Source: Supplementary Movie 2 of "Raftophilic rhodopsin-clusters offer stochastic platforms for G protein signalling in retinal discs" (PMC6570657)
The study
The authors image rhodopsin, its G protein transducin, the enzyme PDE6 and a lipid in native disc membranes of bullfrog rod photoreceptors, to learn how these molecules move and are distributed. They use the disc exposed at the cut end of mechanically fragmented rod outer segments, lying close to the glass.

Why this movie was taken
Single-molecule tracking uses very sparse label; here the probe is about 100 times more concentrated, so that many rhodopsin molecules are seen together. The disc is dark-adapted. Rhodopsin is labelled with a Fab' antibody fragment (Fab'-1D4) carrying a near-infrared dye; grey level is dye fluorescence, so brighter means more labelled rhodopsin. The single panel shows one disc face-on (frog discs are about 8 µm wide), lit by a steeply inclined 750 nm laser. The stated camera rate is 30 frames per second; the printed clock runs from 0 to 9 s in whole seconds. The length of the scale bar is not stated for the movie (2 µm in the related figure).

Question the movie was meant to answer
How is rhodopsin distributed across a dark-adapted disc membrane, and does that distribution change over seconds?

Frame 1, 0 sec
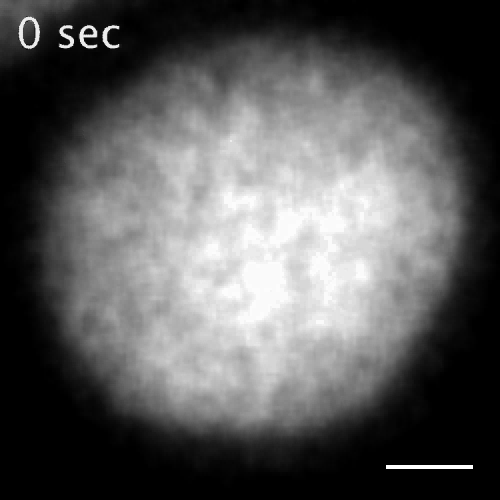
A rod outer segment is a stack of flattened membrane discs packed with rhodopsin. When a photon isomerises its retinal, rhodopsin activates transducin molecules that meet it on the cytoplasmic face; transducin then activates PDE6, which hydrolyses cGMP, so cation channels in the plasma membrane close. Because these proteins meet by lateral diffusion, their arrangement in the membrane could affect signalling. Here the 1D4 Fab' binds rhodopsin's cytoplasmic C-terminal tail; being monovalent, it should not crosslink receptors, and near-infrared excitation should largely spare the dark state.

In this dark-adapted disc, rhodopsin occupies the whole face but unevenly. Labelled receptor is concentrated in a broad, off-centre interior region and declines toward the margin, although uneven illumination or a tilted disc could contribute to that gradient. Within it, rhodopsin signal forms irregular patches, many well under a micrometre to about a micrometre across if the bar is 2 µm, separated by dimmer gaps. The patches probably hold many receptors each, but the brightest are saturated, and clumped label or chance crowding could also produce mottling. Classical work describes rhodopsin as freely diffusing at roughly half a square micrometre per second, fast enough to blur random patches of this size within about a second. Whether they persist, move or dissolve is the test ahead.

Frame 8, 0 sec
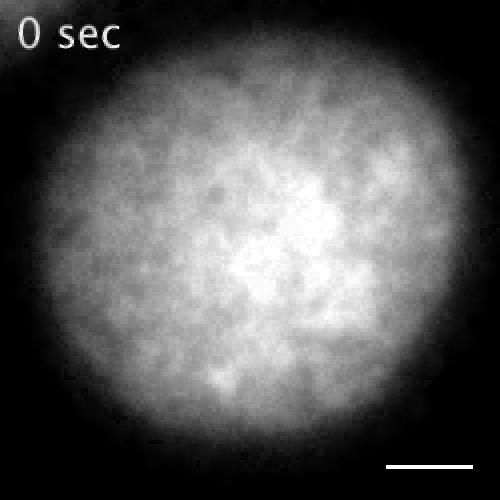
Rhodopsin is redistributing within the disc membrane in less than a second, since the clock still reads 0. The fine patches and gaps do not hold: several small patches in the interior dissolve or merge, while receptor signal gathers into a larger, irregular cluster beside the brightest central patch. That central patch lasts through the interval but keeps changing outline, and the broad interior enrichment and dimmer margin stay in place.

Lateral diffusion probably explains the fast remodelling: at half a square micrometre per second, a receptor would wander about 0.7 µm in a quarter of a second, the size of the smaller patches. Dye blinking and noise could add flicker, but the disc outline stays put, so drift of the whole disc is unlikely. The central patch outlives the smaller ones, as diffusion predicts for a wider excess, because relaxation time grows with the square of width. Its survival for a quarter of a second therefore needs neither binding nor a raft, though saturation hides its internal turnover and uneven illumination could still sustain the broad gradient.

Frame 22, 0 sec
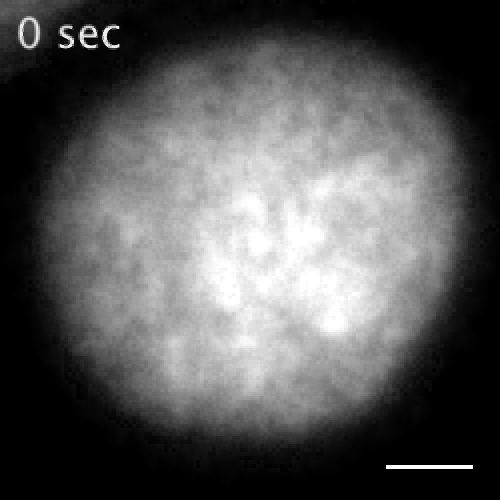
Rhodopsin keeps turning over between short-lived patches, and this includes the large central one, which breaks up. The two big bright areas fragment first, then receptor signal gathers into several smaller patches with dim gaps between them, all while the clock still reads 0. One compact patch, at the edge of the enriched interior facing the margin, fades and brightens again in nearly the same place. Receptors may be passing through a favoured site there, though chance could also explain it.

The pattern does not blur toward uniformity: new patches form as old ones dissolve, so the mottling looks like a dynamic steady state. Weak, reversible rhodopsin association, perhaps with lipids, could produce this, but so could free diffusion itself, because the number of labelled receptors in any small area fluctuates continually when only a fraction carries dye. The broad interior enrichment and dimmer margin outlast this turnover, but that does not show they are actively maintained: diffusion would need some seconds to even out a gradient across the whole disc, and uneven illumination would not relax at all.

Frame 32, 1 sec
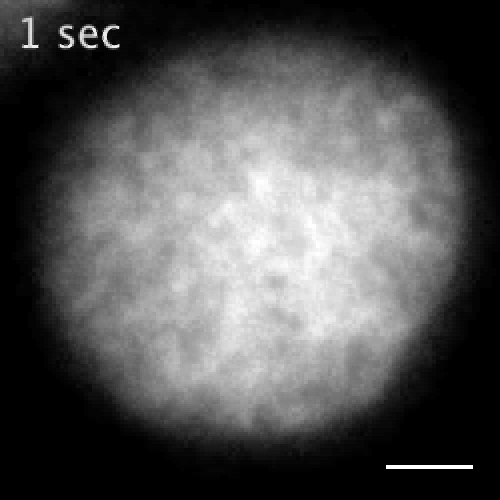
Rhodopsin's large interior patches disperse over this interval, leaving finer, lower-contrast mottling with small gaps by the 1 s mark. The loss is not steady: the big patches fade, two partly re-form nearby, then they give way to shorter streaks and spots. So the finer pattern now may be one swing of a fluctuating distribution rather than real evening-out.

One small patch, about half a micrometre across if the bar is 2 µm, stays near the upper border of the enriched interior for roughly a quarter of a second while its neighbours change. Free diffusion would largely blur a closed group by then, so receptors may be exchanging through a favoured site, though repeated chance crowding is possible. Other patches change between consecutive camera frames, when a receptor should wander only about 0.25 µm, so dye blinking, noise or uneven laser light probably contributes.

A compact spot about half a micrometre wide, just inside the upper margin, has held its place since the first frames and is now roughly 20% dimmer than the margin on either side. A gap that outlasts the turnover around it is probably structural, a place on the disc rim with little rhodopsin. The broad interior enrichment persists.

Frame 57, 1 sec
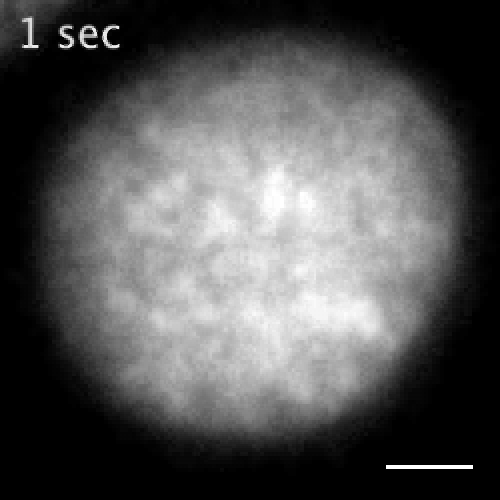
Rhodopsin gathers into coarse clusters again, so the finer mottling at the 1 s mark was one swing of a fluctuating distribution, not evening-out. Receptor signal first builds above and beside the disc centre, on the scale-bar side, and a broad enrichment stays there for about 0.6 s while its shape and exact position keep changing. By now labelled receptor is concentrated in two compact patches in the upper interior and a longer one, about 2 µm if the bar is 2 µm, toward the lower margin.

At the classical diffusion rate a micrometre-wide excess loses most of its contrast in about 0.2 s, but one twice as wide lasts about four times longer, so diffusion could account for the slow, broad enrichment as well as the faster patches inside it. It can also account for new patches: a limited number of freely moving labelled receptors will keep crowding by chance. Weak rhodopsin association could add to this but is not required.

The margin stays dimmer, but the gradient is not fixed. The half of the disc nearer the scale bar was about 16% brighter than the other half at the start and is now about 9% brighter. Diffusion would need roughly 10 s to shift receptor across the whole disc, so a slight change in tilt, focus or illumination is likelier.

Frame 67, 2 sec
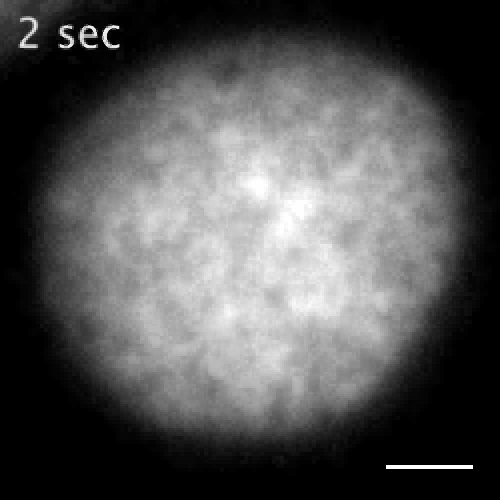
Rhodopsin's coarse clusters dissolve and new ones form within about a third of a second. The long patch toward the lower margin contracts to a compact spot, splits, spreads briefly into a broader bright area and fades. Labelled receptor then looks nearly even across the interior for a moment, so the membrane can pass through a low-contrast state without settling there. Almost at once receptor signal gathers in a patch above the centre, which lasts through the final frames while a smaller one appears beside it.

The upper interior has therefore refilled after being almost erased, which fits sites where receptors linger but also chance crowding under brighter illumination. Lateral diffusion could explain the patch's survival over those frames. Its onset is harder to explain: gathering receptors over a micrometre should take about 0.1 s, so blinking or noise probably adds to it.

The dim spot just inside the upper margin stays in place throughout, about 13% darker than the margin beside it. It may be an incisure, an infolding of the disc rim; frog rods have up to about 20 (PMC10361718). Its compact shape would also fit the place where the ciliary axoneme runs alongside the disc edge.

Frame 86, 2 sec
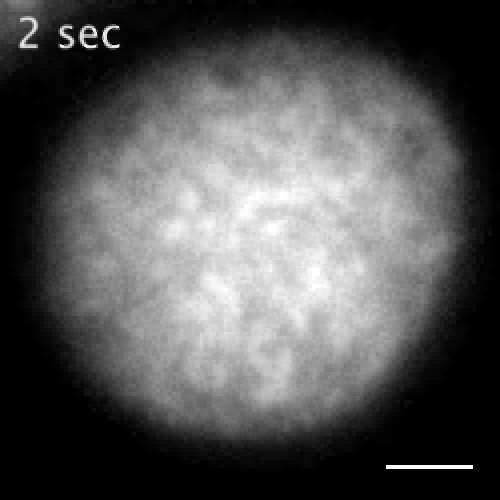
Rhodopsin passes through another cycle of clustering and dispersal, ending with labelled receptor in many small spots and short streaks across the interior instead of a few coarse patches. Early on, receptor signal above the centre splits and reshapes, while signal in the lower interior, on the side of the earlier long patch, condenses into one compact patch. That patch weakens, condenses again about 0.1 s later as the brightest cluster, then shrinks to a spot and sinks toward the level of its surroundings over roughly 0.3 s. This is close to the time expected if a micrometre-wide excess relaxes by diffusion, so a stable raft is unlikely. The sharp outline when it first condenses may be exaggerated by compression.

A curved band re-forms above the centre in the later frames. Refilling there again is consistent with receptors lingering, but the brighter-lit centre would favour the same result by chance.

The dim spot inside the upper margin remains about 15% darker than its flanks, which favours a fixed feature such as an incisure or the axoneme's position. The interior stays brighter than the margin, but the two halves of the disc have kept evening out: the scale-bar side is now only about 5% brighter.

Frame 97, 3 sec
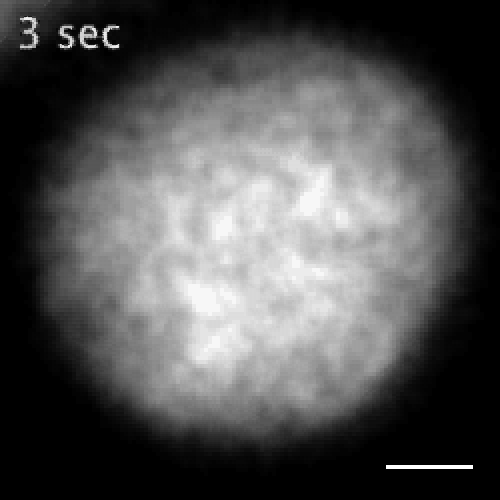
Rhodopsin moves from scattered spots back into coarse clusters, and this time two sites keep their enrichment while their shapes change. Below the disc centre, away from the scale bar, receptor signal condenses into a compact patch, stretches into an oblique streak, dims, then strengthens into the largest cluster; a neighbour closer to the margin stands out only at the end. Diagonally across, above the centre, another patch weakens and recovers. Between them, spots and gaps rearrange from frame to frame.

The lower site stays enriched for roughly 0.3 s. That is no evidence for binding: 0.2 s is only the time in which a micrometre-wide excess should lose about two thirds of its contrast at the classical rate, chance refilling prolongs some sites, and frog rods have given apparent diffusion constants several times lower before correction for disc geometry (PMC2736152). Weak self-association or a lipid preference remains possible. Compression probably exaggerates the final clusters' hard edges.

The dim spot inside the upper margin is again in place, strengthening the case for an incisure or other fixed feature. The broad interior enrichment persists.

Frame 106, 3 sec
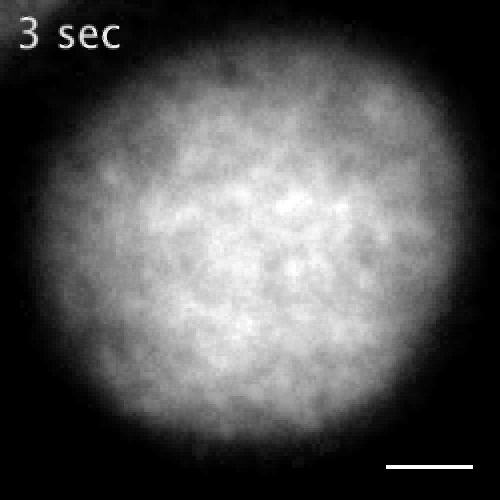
Rhodopsin goes from coarse clusters to a fine, low-contrast mottle, so those clusters were another passing state. Their hard edges soften almost at once, faster than diffusion could erase micrometre-wide patches, so compression made the last note's final clusters look more distinct than they were.

The dispersal is not steady. Labelled receptor regroups above the centre and to one side of it, draws out into thin branching streaks, condenses into separate patches, then loses contrast. The lower site stays enriched through the early changes, shrinks to a spot nearer the margin, then becomes a short streak and largely fades. That roughly 0.2 to 0.3 s decline suits diffusive relaxation, with or without brief, weak association, and argues against a stable raft. The streaks form too briefly to suggest a fixed membrane scaffold.

The dim spot inside the upper margin blurs midway and returns, still consistent with an incisure. The interior stays broadly bright, so only its internal pattern has turned over.

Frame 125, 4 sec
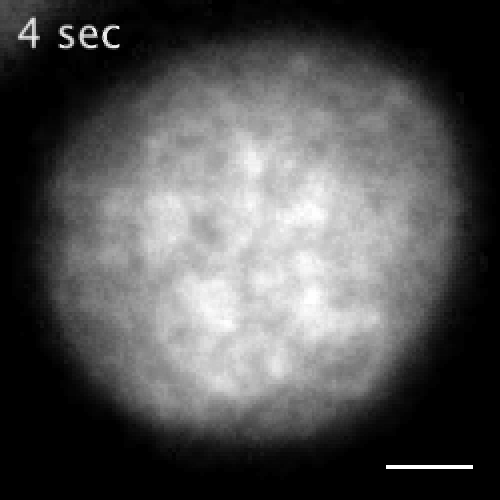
Rhodopsin swings from fine mottle back to coarse clusters, again by an uneven route. Labelled receptor first gathers in a compact patch above the centre, spreads into oblique bands, then becomes nearly even. A patch less than a micrometre long then appears just below the centre and is lost about 0.1 s later, a lifetime lateral diffusion can explain. By 4 s, receptor signal forms several separate clusters around dimmer gaps, the clearest pair lying in the lower interior.

The cluster farther from the scale-bar side of the disc has a history: its neighbourhood stays enriched, in changing shapes, for roughly 0.6 s. One closed micrometre-wide group should have dispersed by then, so different receptors have probably crowded there in turn. Ordinary density fluctuations in a freely diffusing population would include such episodes, so a preferred site is possible but not needed.

The dim spot inside the upper margin is still about 17% darker than the margin beside it, which keeps the case for a fixed feature. The interior remains brighter than the margin, but the two halves of the disc are now almost equally bright, so the side-to-side part of the first gradient has gone.

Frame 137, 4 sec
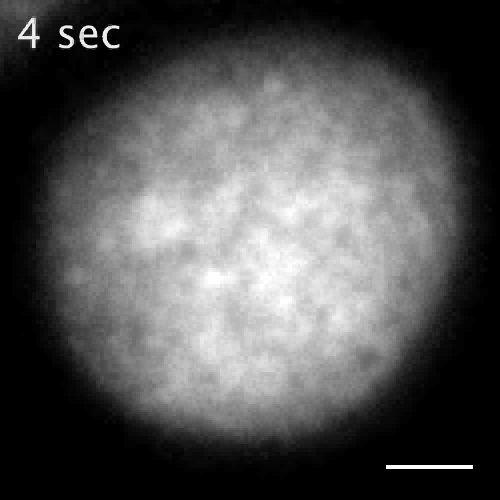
Rhodopsin's paired lower clusters break up, and labelled receptor ends in a broader, irregular patch around and just below the centre. The cluster on the side away from the scale bar shrinks to a spot within about 0.07 s and fades; its partner spreads into an oblique band. The interior becomes nearly even before new patches form, so the membrane again passes through a low-contrast state without settling there.

Midway between the centre and the margin, opposite the scale bar, another area stays enriched through about 0.4 s: it weakens, condenses into a compact patch, fades and strengthens again. It lies outside the brightest centre, so brighter illumination alone explains it less well. Receptors may exchange through a site where they linger, although chance refilling remains possible.

The dim spot inside the upper margin is shallow at first and clearer by the end, about 10% darker than its flanks on average. A second gap, inside the lower margin toward the scale bar, recurs and ends distinct but is less constant; either could be an incisure, since frog discs have many.

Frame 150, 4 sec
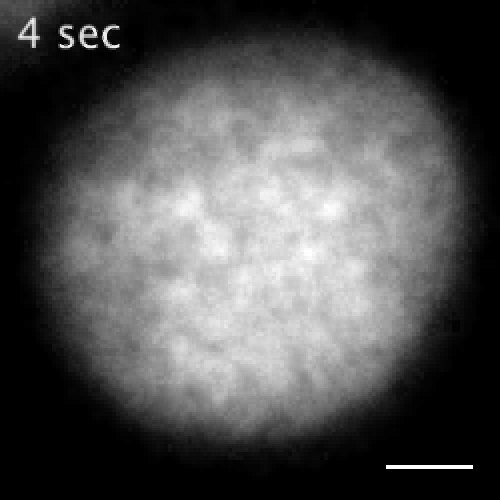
Rhodopsin keeps one shifting enrichment just below the disc centre for about 0.3 s before it disperses. The irregular patch there first loosens into a band, condenses into a bright cluster, then thins to an oblique streak with a small spot at its upper end. It fades, and labelled receptor finishes in several small spots, mostly in the upper interior. Re-condensing after spreading means the cluster is not one closed group simply relaxing; random arrival of more labelled receptors is enough to explain it, and brief association could add to it.

The area midway toward the margin opposite the scale bar weakens, sharpens again and dims; compression probably hardens its outline when it is sharpest. Enrichment then reappears about 0.7 µm nearer the centre if the bar is 2 µm. This supports recurrent filling of that region, but the shift argues against receptors lingering at one fixed spot.

The gap inside the lower margin is indistinct by the end, so it was probably a passing fluctuation. The spot inside the upper margin is shallower than before, about 10% darker than its flanks, but present in nearly every frame, as a structural feature should be. The broad gradient persists.

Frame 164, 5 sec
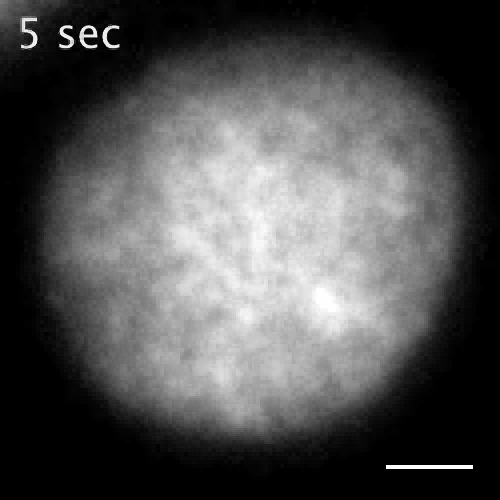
Rhodopsin moves from scattered small spots to one dominant compact patch between the disc centre and the margin, on the scale-bar side. That region becomes broadly enriched about midway through this roughly 0.5 s interval, splits into smaller spots, weakens, then condenses into the brightest patch, nearly 1 µm long if the bar is 2 µm. Because enrichment there lasts about 0.2 s, lateral diffusion could sustain it. The final sharpening means receptors were gathered again, by brief association or by chance crowding, though saturation hides how strong the enrichment is.

On the opposite side, a patch in the upper interior lasts about 0.2 s and disperses, as diffusion predicts. Spots above and below the centre are briefer, so blinking or noise probably contributes. Small undulations of the exposed disc membrane through the inclined light might also change local brightness without moving receptors.

The dim spot inside the upper margin is hard to see in single frames now, but its place is still about 9% darker than the margin on either side when the interval is taken together, so it is shallower rather than gone. The broad gradient persists after about 5 s, while the patches within it keep turning over.

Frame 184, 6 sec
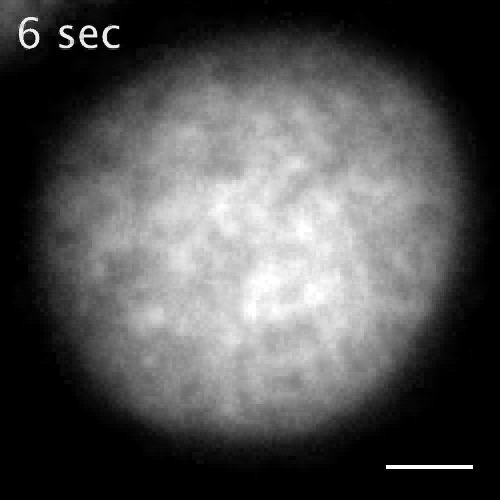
Rhodopsin's dominant patch on the scale-bar side disperses within about 0.1 s, and over the next half second labelled receptor regroups into a wider cluster nearer the centre. The lost patch was nearly 1 µm long but only about half that wide if the bar is 2 µm. Relaxation time scales with the square of width, so lateral diffusion could erase it that fast, which argues against a stable raft.

Receptor signal then appears as small, shifting spots and short-lived patches. An elongated patch flares above the centre and is largely gone 0.1 s later; its unusually straight upper edge probably reflects compression. Meanwhile the area below the centre, toward the scale bar, stays patchily enriched for about 0.3 s and ends as an irregular cluster, about 2 µm across, around a dimmer gap. An excess that wide should need the better part of a second to relax, so diffusion can keep the region enriched while smaller patches inside it come and go; no holding of receptors has to be invoked. The broad gradient persists.

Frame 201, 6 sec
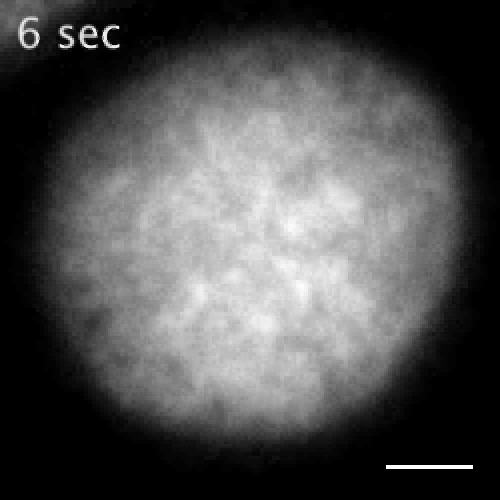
Rhodopsin's wide cluster below the disc centre, on the scale-bar side, keeps reorganising for most of this roughly 0.5 s interval, then loosens into smaller spots. The ring around its dim gap opens into separate patches, receptor signal gathers slightly lower, appears as one irregular patch whose hard edges are probably exaggerated by compression, and divides again into three compact spots. By the end these have weakened, and labelled receptor is spread among several spots and a broader patch just above and beside the centre.

This is the behaviour expected of a broad diffusive excess. If a 1 µm excess relaxes in about 0.2 s, one about 2 µm across should take about 0.8 s, so lateral diffusion alone could keep this region enriched while smaller patches inside it turn over faster. Brief rhodopsin association remains possible but is not required, and brighter illumination there may still contribute. The interior-to-margin gradient is unchanged.

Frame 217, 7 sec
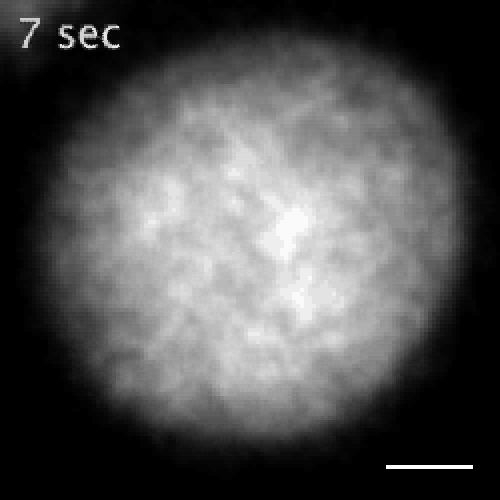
Rhodopsin stays enriched beside the disc centre, on the scale-bar side, through this roughly 0.5 s interval, while the patches that make up the enrichment keep changing. Two small patches first weaken and shift outward, then labelled receptor fills a broad area about 1.5 to 2 µm across if the bar is 2 µm. This divides into two compact patches, which join and end as one oblique patch about 1 µm long, with a second patch re-forming below it.

Diffusion could keep so broad an excess alive for roughly half a second, but on average should spread it, so the narrowing suggests receptors gathering again, by brief association or a random fluctuation. Saturation hides true density, brighter illumination favours this site, and compression probably sharpens the final outline. Opposite, a small patch disperses within about 0.1 s and a weaker one appears later, consistent with diffusive turnover. The broad gradient persists.

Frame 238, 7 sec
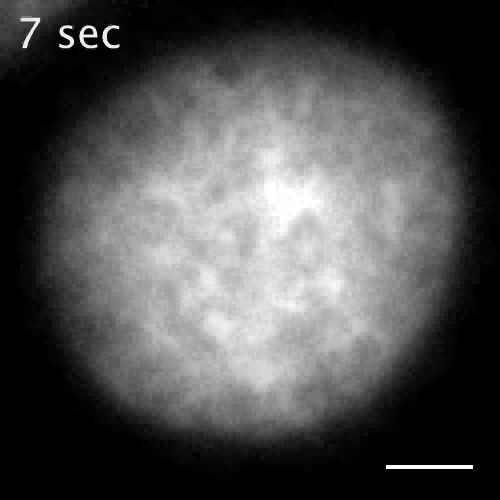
Rhodopsin now gives its clearest example of a lasting cluster. The oblique patch beside the disc centre weakens, and receptor signal condenses just above it into a compact patch about 1 µm across if the bar is 2 µm. That patch keeps nearly the same place for about 0.5 s, then widens to an irregular 1.5 µm cluster. The same neighbourhood was already enriched before this interval began, so the excess has now lasted nearly 1 s. Elsewhere turnover continues: the companion patch below is lost early, patches opposite change shape, and small spots gather in the lower interior by the end.

A lone 1 µm excess should have lost most of its contrast within a few tenths of a second, so receptors have probably been exchanged or added here. But the patch grew out of a broad enrichment nearly 2 µm wide, which diffusion alone could sustain for about this long, and much of the cluster sits at the top of the recorded brightness range, so any fading would be hidden. It may therefore be a long density fluctuation; weak self-association, a lipid preference or a small bulge of the membrane in the inclined light would also fit. Its changing outline and slight shift argue against a rigid raft. The broad gradient persists.

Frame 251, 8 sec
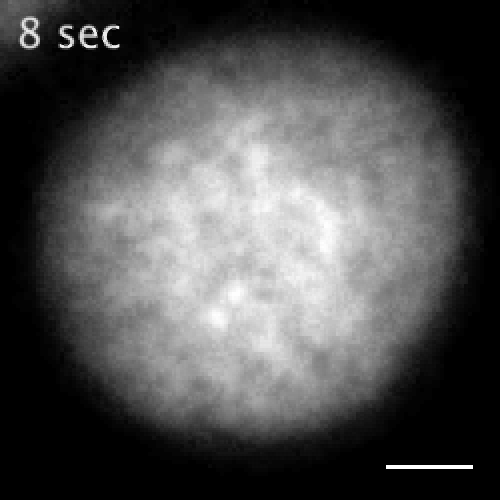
Rhodopsin's lasting cluster beside the disc centre loses its unity over this roughly 0.5 s interval, although labelled receptor keeps returning to that area. The 1.5 µm cluster weakens within about 0.1 s, brightens again almost at once, then breaks into streaks and a compact spot. It ends as a thin arc nearly 2 µm long, if the bar is 2 µm. Two small spots also stand out below the centre by the end, one where a weaker patch lay just before.

Diffusion should take about 0.4 s to relax a 1.5 µm excess, so the early dip and recovery probably include membrane undulation, blinking or noise. The later decline, spread over the following third of a second, fits that diffusive pace, and recurrent filling still allows brief association or chance crowding under brighter light. It argues further against a rigid raft.

The dim spot inside the upper margin is deep again, about 17% darker than its flanks in every frame. After 8 s in one place while patches nearby have turned over many times, it is probably a fixed structure of the disc edge. The broad gradient persists.

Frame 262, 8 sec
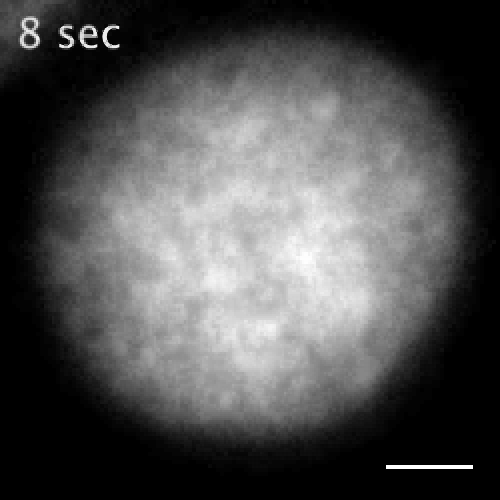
Rhodopsin's thin arc beside the disc centre breaks up within about 0.1 s, and labelled receptor gathers slightly lower, at a site that stays enriched for the rest of this roughly one-third-second interval. The patch there is irregular at first, lengthens to about 1 µm if the bar is 2 µm, shrinks to a half-micrometre spot, then splits and softens into a broad enrichment. Its position wanders by only about half a micrometre. Lateral diffusion should relax a half-micrometre spot in about 0.05 s, so the successive shapes are probably different groups of receptors crowding by chance within a broader, slower excess; the brighter surroundings make such refilling easier to see, and brief holding of receptors is possible but not required.

The paired spots below the centre vanish early. The compact one that appears about 1 µm away is probably a new patch, since receptors could hardly diffuse that far together so quickly. It fades, and a weaker patch ends near its place.

The dim spot inside the upper margin keeps its place, about 14% darker than its flanks, as expected of a fixed feature at the disc edge. The broad gradient persists.

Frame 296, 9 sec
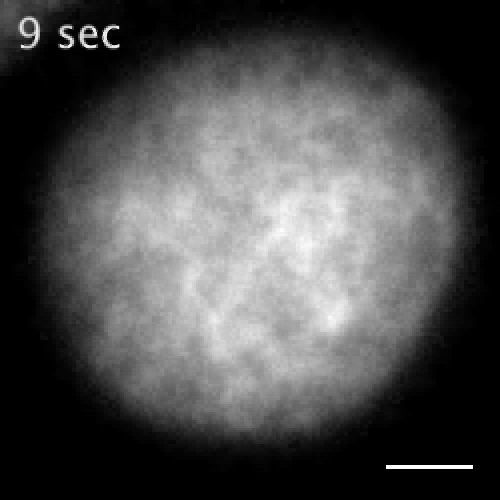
Rhodopsin passes from one set of clusters to another over this roughly 1.1 s interval, finishing in a branched band of patches beside and below the disc centre. Early on, labelled receptor condenses into two bright patches. The one beside the centre, on the scale-bar side, is largely gone about 0.2 s later, as diffusion allows. The one below the centre shrinks more slowly, and its site appears enriched repeatedly for roughly 0.5 s. A patch on the opposite side recurs for about 0.4 s, shifting slightly, before it blends into its surroundings. A closed micrometre-wide group would not last that long, but the repeated fading and refilling is what random crowding of a diffusing population would give; brief association could add to it. No patch keeps its shape like a rigid raft.

The dim spot inside the upper margin is shallower, about 9% darker than its flanks, and other dim spots now lie along that margin, so single frames show it poorly even though its place stays dark on average. After 9 s, the broad interior-to-margin gradient remains while its fine pattern has turned over many times; uneven illumination remains a possible cause of that gradient.

